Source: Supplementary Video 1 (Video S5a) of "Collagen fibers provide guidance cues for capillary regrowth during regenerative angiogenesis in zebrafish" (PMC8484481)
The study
The authors ask what part collagen fibres play in the growth of new blood vessels. Most of the work is on regenerating tail fins of adult zebrafish; a cell-culture assay looks at the movement of endothelial cells on different collagen coatings.

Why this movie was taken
It is one of three conditions in a scratch-wound assay (collagen I, collagen IV, no coating); the file order and clock indicate that this is the collagen I well. Human umbilical vein endothelial cells (HUVEC) were plated in a coated 96-well plate, grown overnight to confluence, and scratched with a 96-well wound-making tool. The well was then washed, given fresh medium and filmed in an IncuCyte incubator microscope. It is a single greyscale panel with no fluorescent marker described and no coloured wound mask in the frames shown. The cell-free band across the middle of the first frame is the scratch. Images were taken every hour; the printed clock runs from 0 h to 17 h. No scale bar is given.

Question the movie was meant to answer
How do endothelial cells on collagen I behave after a scratch, and does the cell-free area change over time?

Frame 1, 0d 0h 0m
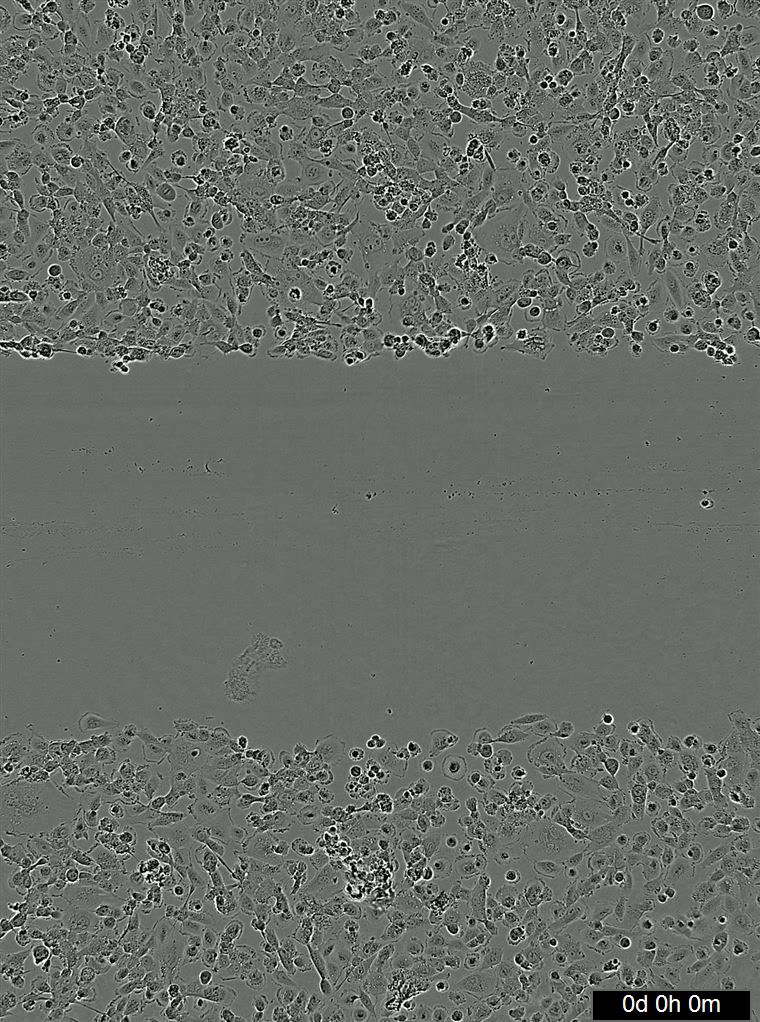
Human umbilical vein endothelial cells normally line a vessel as a flat sheet, joined by VE-cadherin junctions and anchored through integrins to a basement membrane rich in collagen IV and laminin. Here they sit on collagen I, the fibrillar collagen of the surrounding tissue, which sprouting endothelium meets when it leaves that membrane. In other work on these same cells, α2β1 is the main integrin for adhesion, spreading and migration on collagen, while α1 is scarce and blocking it changes little (PMC9751114). Scratching removes neighbours and contact inhibition along two margins. Edge cells would be expected to polarise, push Rac- and Arp2/3-driven lamellipodia into the space and pull followers through their junctions. The assay asks whether they do so on this substrate.

The system is freshly wounded and has not visibly responded. The two margins are nearly straight, and the gap is empty apart from specks, faint scrape lines and one flat remnant, probably cell residue. Rounded, refractile cells cluster along stretches of one margin, probably injured or partly detached by the tool, and few edge cells show broad protrusions. Behind both margins, flat cells with visible nuclei mix with spindle-shaped and many rounded cells, some in clumps, with bare substrate between them. The sheet is therefore dense but loosely joined, and many rounded cells may be stressed, dying or poorly attached; a still frame cannot distinguish these.

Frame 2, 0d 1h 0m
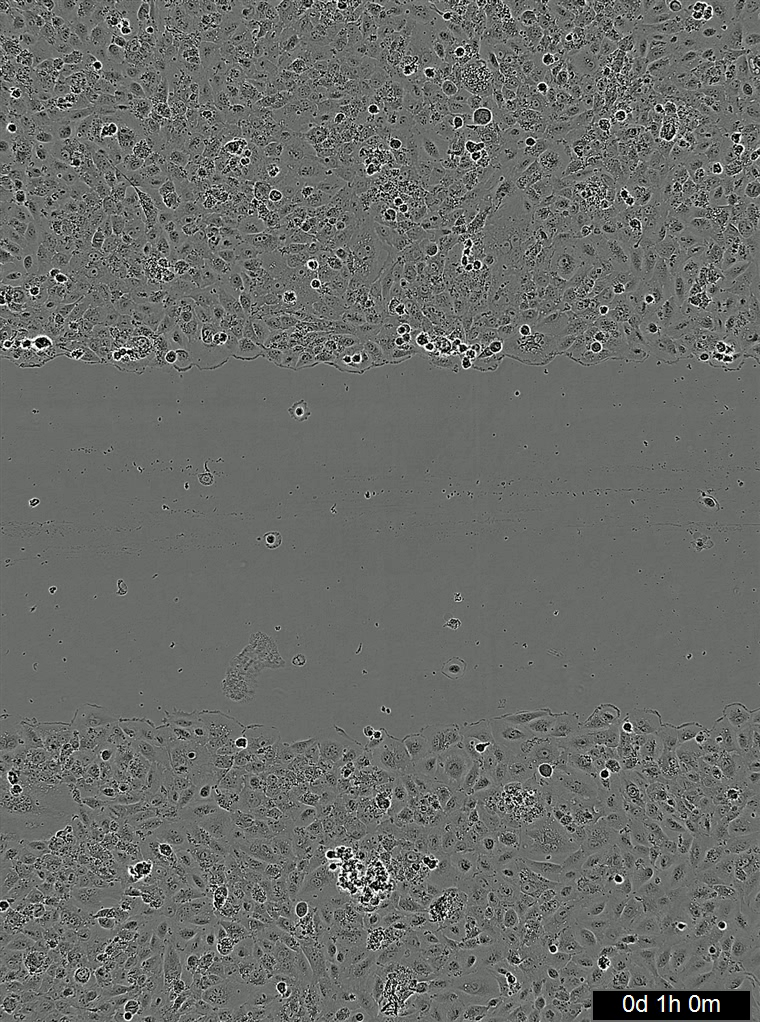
The endothelial cells are respreading across the whole sheet, and the front row has begun to polarise into the wound. Deep behind both margins, retracted and rounded cells have flattened, closing most of the bare patches. This points mainly to recovery from handling: scratching, washing and cooling probably triggered Rho-driven contraction and weakened junctions, which warm fresh medium let the cells reverse. The earlier suspicion that many rounded cells were dying now looks too pessimistic, although refractile clumps persist.

At both margins, edge cells have pushed out broad, thin lamellipodia that form a nearly continuous scalloped front, consistent with Rac- and Arp2/3-driven actin assembly gripping the coating through integrins. The fronts have gained only a narrow strip, so this is mostly spreading, with little evidence yet of cell bodies moving. A few isolated cells, some with flattened skirts, now sit in the gap; they probably settled from the medium, since most lie too far from either edge to have crawled there, and their spreading suggests the scraped surface remains adhesive.

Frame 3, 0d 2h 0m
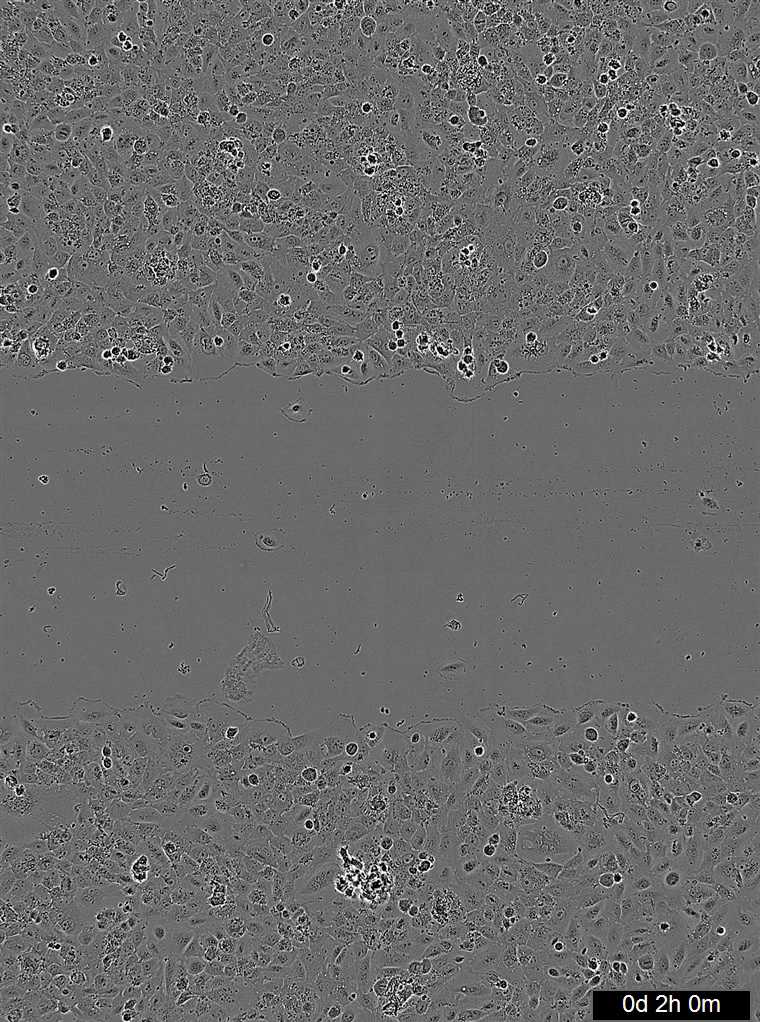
The endothelial sheet has begun to invade the wound, with the front row leading and deeper cells barely moving yet. Both margins have gained a further narrow strip, while the cell remnant in the gap stays in place, so the advance is real. The lamellipodia still form a mostly continuous border, suggesting that edge cells remain coupled rather than breaking away singly. A recognisable large cell several rows back has hardly shifted, so traction from the front has probably not yet recruited those followers.

Advance is uneven: under one cluster of rounded cells, a broad lobe has pushed well beyond its neighbours. The rounded cells shifted less than this edge, so the lobe is mainly lamellar extension, perhaps an emerging leader with locally higher Rac activity.

Several isolated cells have gone from rounded to flat, lopsided or elongated with little displacement. This strengthens the case that the scraped surface supports adhesion, and shows that these cells can spread and change shape without neighbours.

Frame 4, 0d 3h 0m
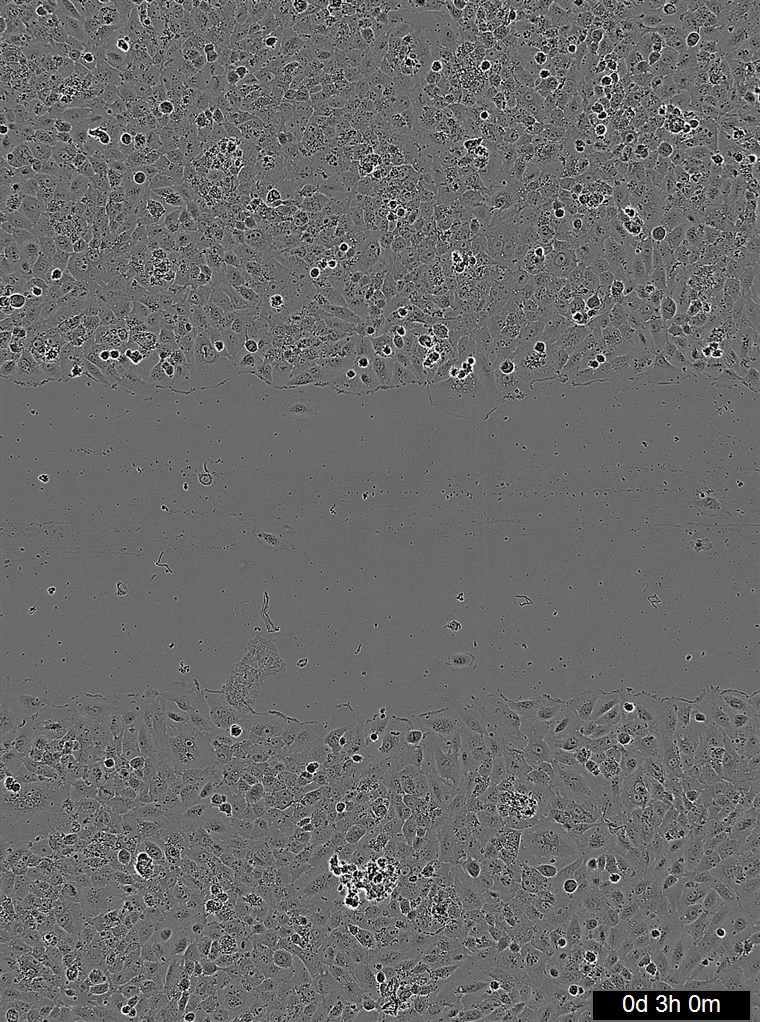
The endothelial fronts keep creeping inward, but the two sides now differ in how. At the lower margin, cell bodies in the first rows move nearly as far as the edge itself, and the movement fades to nothing a few rows back, so collective migration has begun there. At the upper margin, the edge gains a similar strip while most bodies behind it move less than half as far, so thin lamellae still account for most of its advance. The recognisable large cell several rows back on that side remains in place, so recruitment has not reached it.

The early lobe at the upper margin has persisted and widened into a broad fan, strengthening the case for a leader cell or a small leader group. Its rim is now faint, consistent with a very thin Arp2/3-built lamella. Granular cytoplasm has appeared just ahead of the rounded cells, suggesting that the cell body is beginning to follow. The rounded cells barely move, so they probably rest on the sheet and neither drive nor block it.

At the lower margin, edge cells have reached the residue, and some extend pointed protrusions toward the gap. Most isolated cells change shape more than position, though one has shifted slightly. Spreading alone therefore does not ensure sustained, directed migration.

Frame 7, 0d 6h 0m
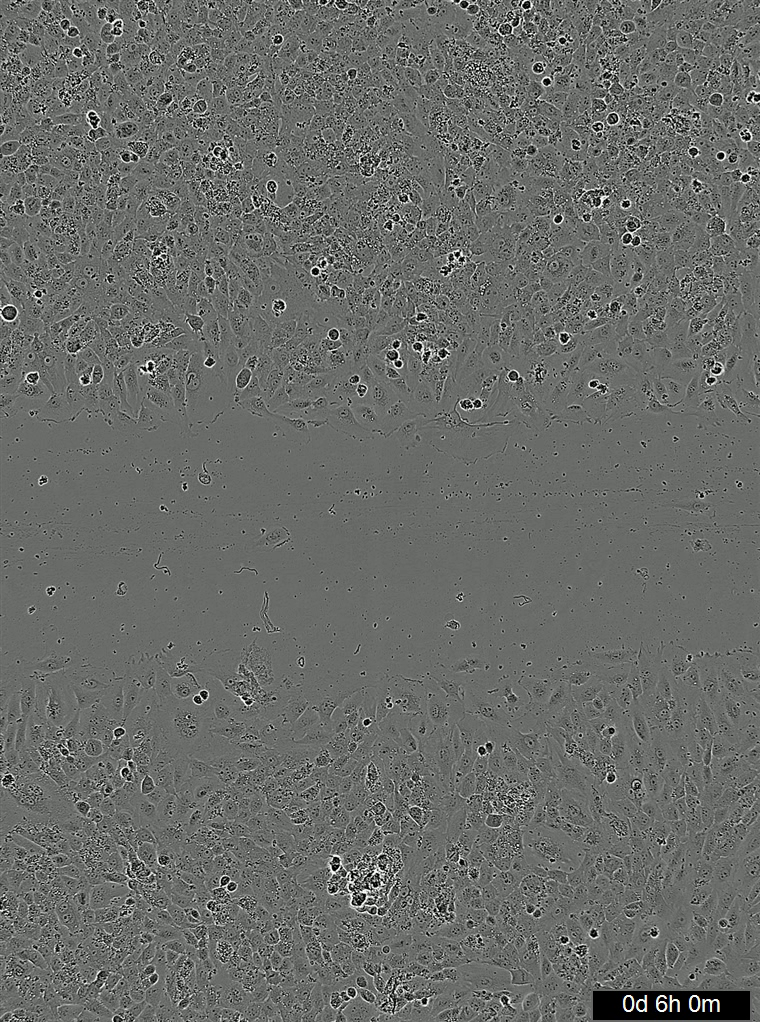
The endothelial sheet now migrates collectively from both sides: bodies in several rows behind the upper edge have joined the advance that began at the lower front, and the gap has lost roughly a fifth of its width since 3 h. A large cell close behind the lower front has moved toward the gap, while the recognisable cell deeper in the opposite sheet has edged only slightly forward, so movement fades with distance. This fits followers being recruited row by row, probably through junctional pulling and freed space.

The early leader lobe advances each hour, which indicates sustained polarity, but its granular body follows more slowly than its thin rim, so the lamella is being drawn out. Some rounded cells near this front are now carried forward, supporting the idea that they ride on the sheet.

Some cells are probably dividing while the wound closes. At 5 h an isolated flat cell in the gap and a cell at the lower edge each round up with a central bar resembling a metaphase plate, and both are flat again by 6 h. A cell behind the upper front looks the same at 5 h. The isolated cell was therefore probably healthy enough to enter mitosis.

Along the lower margin, many cells are elongated toward the wound and the border is more ragged, but most remain in contact. The residue has compacted as edge cells reach it. The upper front has absorbed one nearby isolated cell; others farther out remain largely in place.

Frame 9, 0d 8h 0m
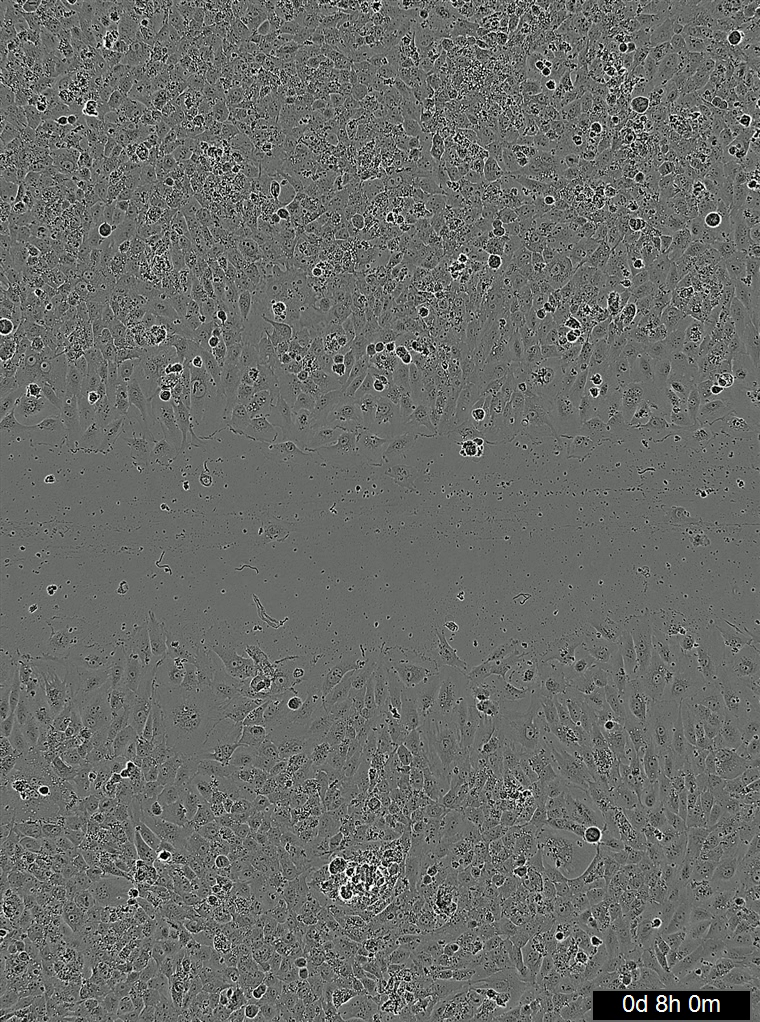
The endothelial sheet continues to migrate collectively, closing about another fifth of the gap in two hours, so its pace has held or risen slightly since 6 h. Both fronts advance, but the large cell behind the lower edge moves less than half as far as its front, and the deep cell in the opposite sheet barely shifts. The leading rows are therefore stretching more than they are being pushed from behind, consistent with traction passed back through junctions. Lower-edge cells are now more spindle-shaped, and several extend narrow points into the gap.

The early leader lobe has not held its lead. Its broad fan was still visible at 7 h but is no longer clear, and a blebbing, refractile cluster now sits where it was. A lobe cell may have contracted or begun dying, although rounded cells could have gathered there. An elongated cell beside it has pushed ahead, so leadership looks temporary.

Edge cells now surround the residue, while most isolated cells stay put.

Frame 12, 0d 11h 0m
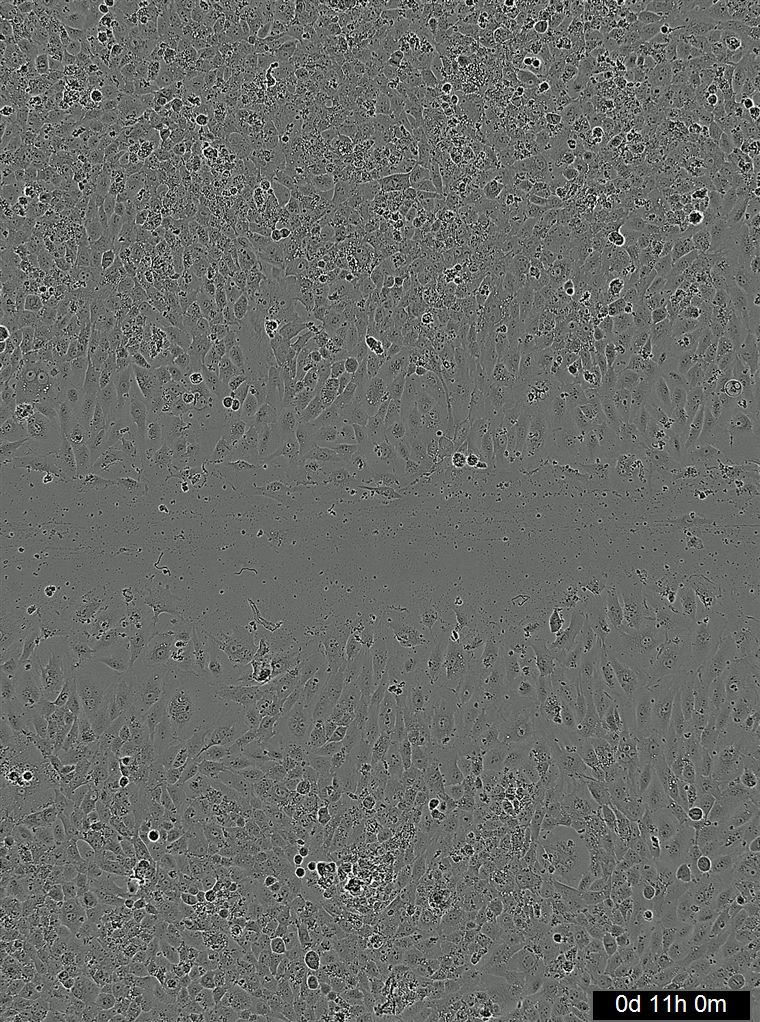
The endothelial sheet keeps invading from both sides at a steady pace, removing well over a third of the remaining gap in three hours. Migration therefore shows no sign of slowing as the fronts approach one another.

Recruitment is reaching further back. A granular cell a few rows behind the upper edge barely moved at first, then gained ground each hour, yet covered less than half the distance of its front. Deeper cells still hold position, and cells between are elongated toward the wound, consistent with pulling through junctions.

The two fronts differ. Several leading cells at the upper edge lie flat along the margin, perhaps guided by scrape lines or held by a shared actin cable, whereas the lower edge is looser and spindle-shaped, with a multipointed cell ahead. The blebbing cluster at the former leader lobe has scarcely advanced and the sheet is passing it, so it is probably stressed or dying cells, not a driver.

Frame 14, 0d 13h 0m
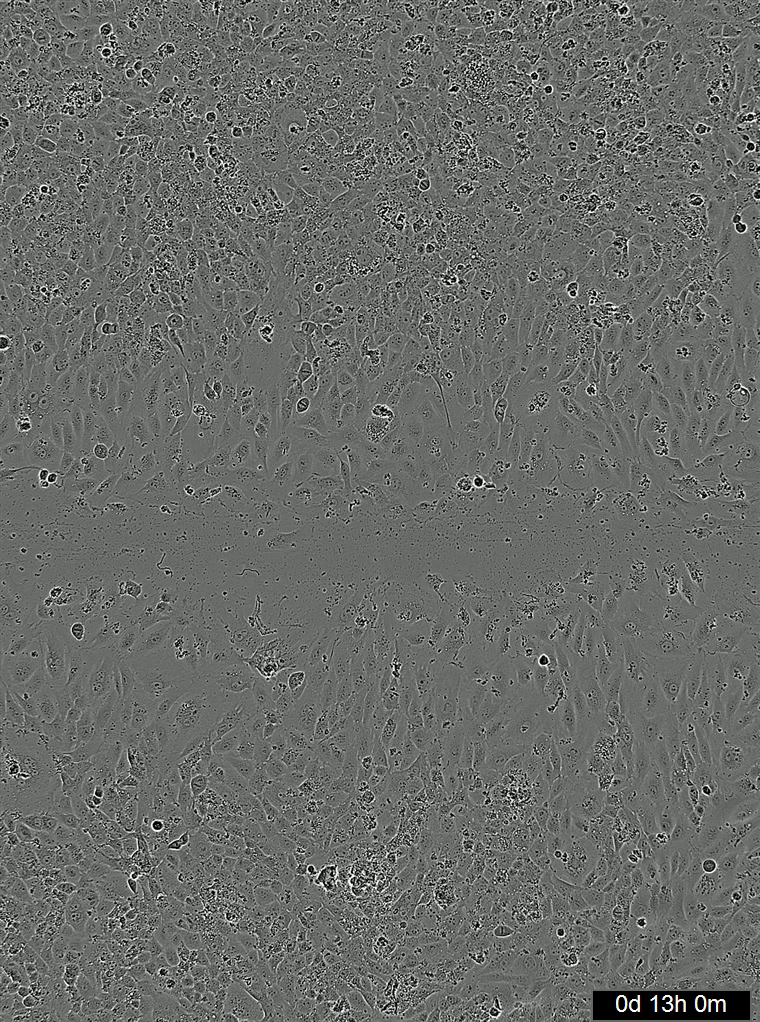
The endothelial sheet keeps closing the wound, taking roughly another third of the remaining gap in two hours, and the two fronts have not met. Near the upper edge, the bright rounded pair left from the blebbing cluster, which had lagged, is now carried forward almost as far as the margin, so it is probably a passive load on the sheet. A granular cell and a vacuole-bearing cell several rows back each cover about half that distance or less, so strain is still graded from front to rear. One flat, elongated cell has moved ahead of the upper margin, so that margin is not held uniformly by a shared actin cable. The lower front has reached isolated cells in its path.

Cells are probably dividing behind both fronts. Behind the upper front, a cell that is round with a central bar at 12 h becomes an elongated body split into two halves by 13 h, as expected for a cell passing from metaphase to late division, and another round cell shows a bar. Behind the lower front, a round cell with the same bar stands among flat neighbours at 13 h. Other rounded singles and pairs lack this sequence, and without a DNA marker detaching or dying cells remain possible. Divisions would add cells, but elongation and displacement at the front still account for most of the closure.

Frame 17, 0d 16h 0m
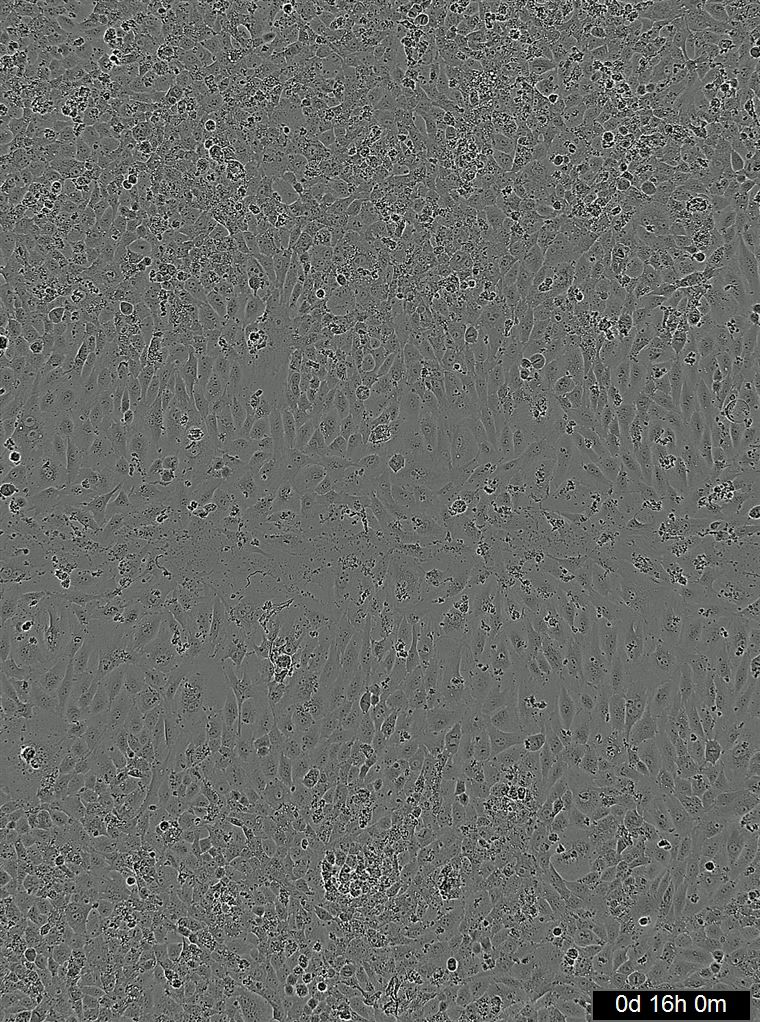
The endothelial sheet is changing from migration into free space to closure: opposing leaders now meet or nearly meet along much of the wound. A narrow strip persists at 15 h, but by 16 h nucleated cells span most of it on one side, leaving thin, patchy openings mainly on the other. Closure is therefore uneven, with early bridges forming where the fronts were closest. VE-cadherin contacts would be expected to damp protrusion and rebuild junctions here, but unlabelled cells cannot show whether a seal has formed.

Followers remain elongated toward the former gap, and the granular cell behind the upper edge advances less than its front, so the sheet is still stretched. No obvious recoil or piling-up is seen where the fronts approach. Loose specks in the closing strip become fewer while clumps on and between the arriving cells grow, so the leaders are probably sweeping up or engulfing debris.

More rounded cells with a central bar appear, behind the lower front at 14 and 15 h and behind both by the end of the interval or shortly before it, strengthening the case for mitosis on both sides of the wound. Each of the lower ones is gone or flat an hour later. Divisions probably help refill the thinned sheet, while migration still accounts for most of the closure.

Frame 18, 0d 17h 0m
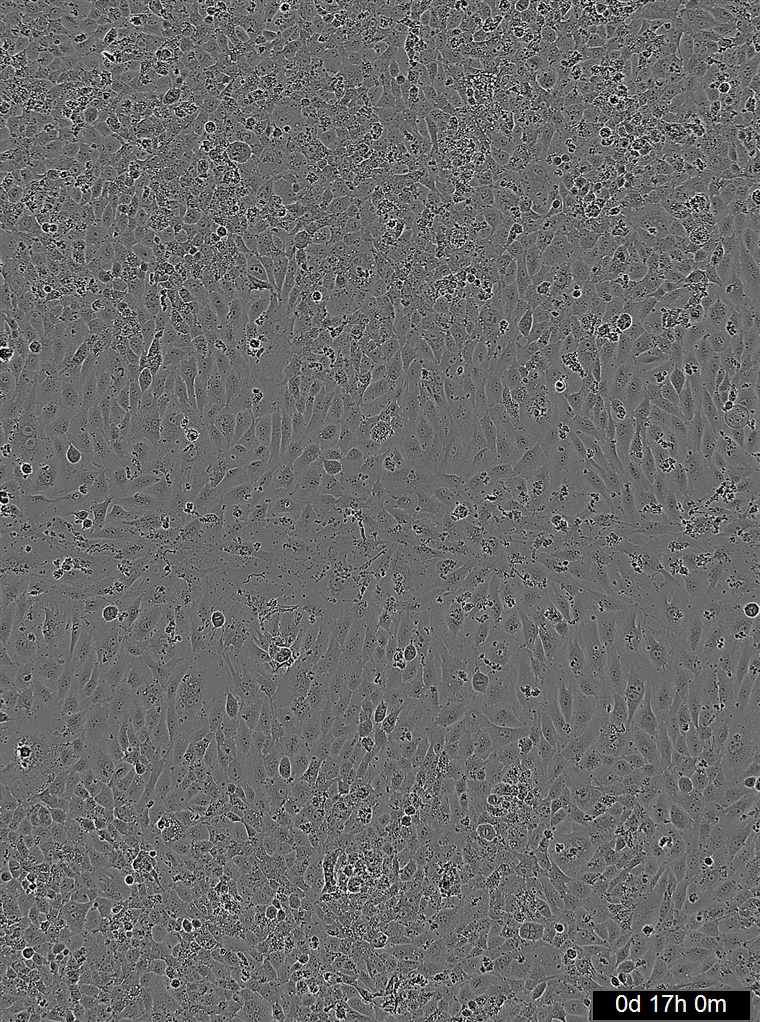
The endothelial sheet is finishing closure by interleaving cells from both fronts, and little clearly cell-free ground remains. On the side that bridged first, nucleated cells now span the former gap, some lying along the seam. The other side keeps thin, smooth patches, which could be bare coating or very flat lamellae. Cells behind the seam still point toward it, so the sheet has not yet relaxed into a compact, cobblestone monolayer.

Specks at the seam stay clumped around cells and do not thin out further in this hour, so most of the sweeping-up had happened before the fronts met.

Two rounded cells with a central bar behind the upper front are no longer round, consistent with mitosis completing within the hour. New round cells appear near the lower front, so probable division continues on both sides as the wound closes.

HUVEC on collagen I therefore nearly close the wound in 17 h, mainly by collective migration. This well alone cannot show that the coating caused or sped closure.

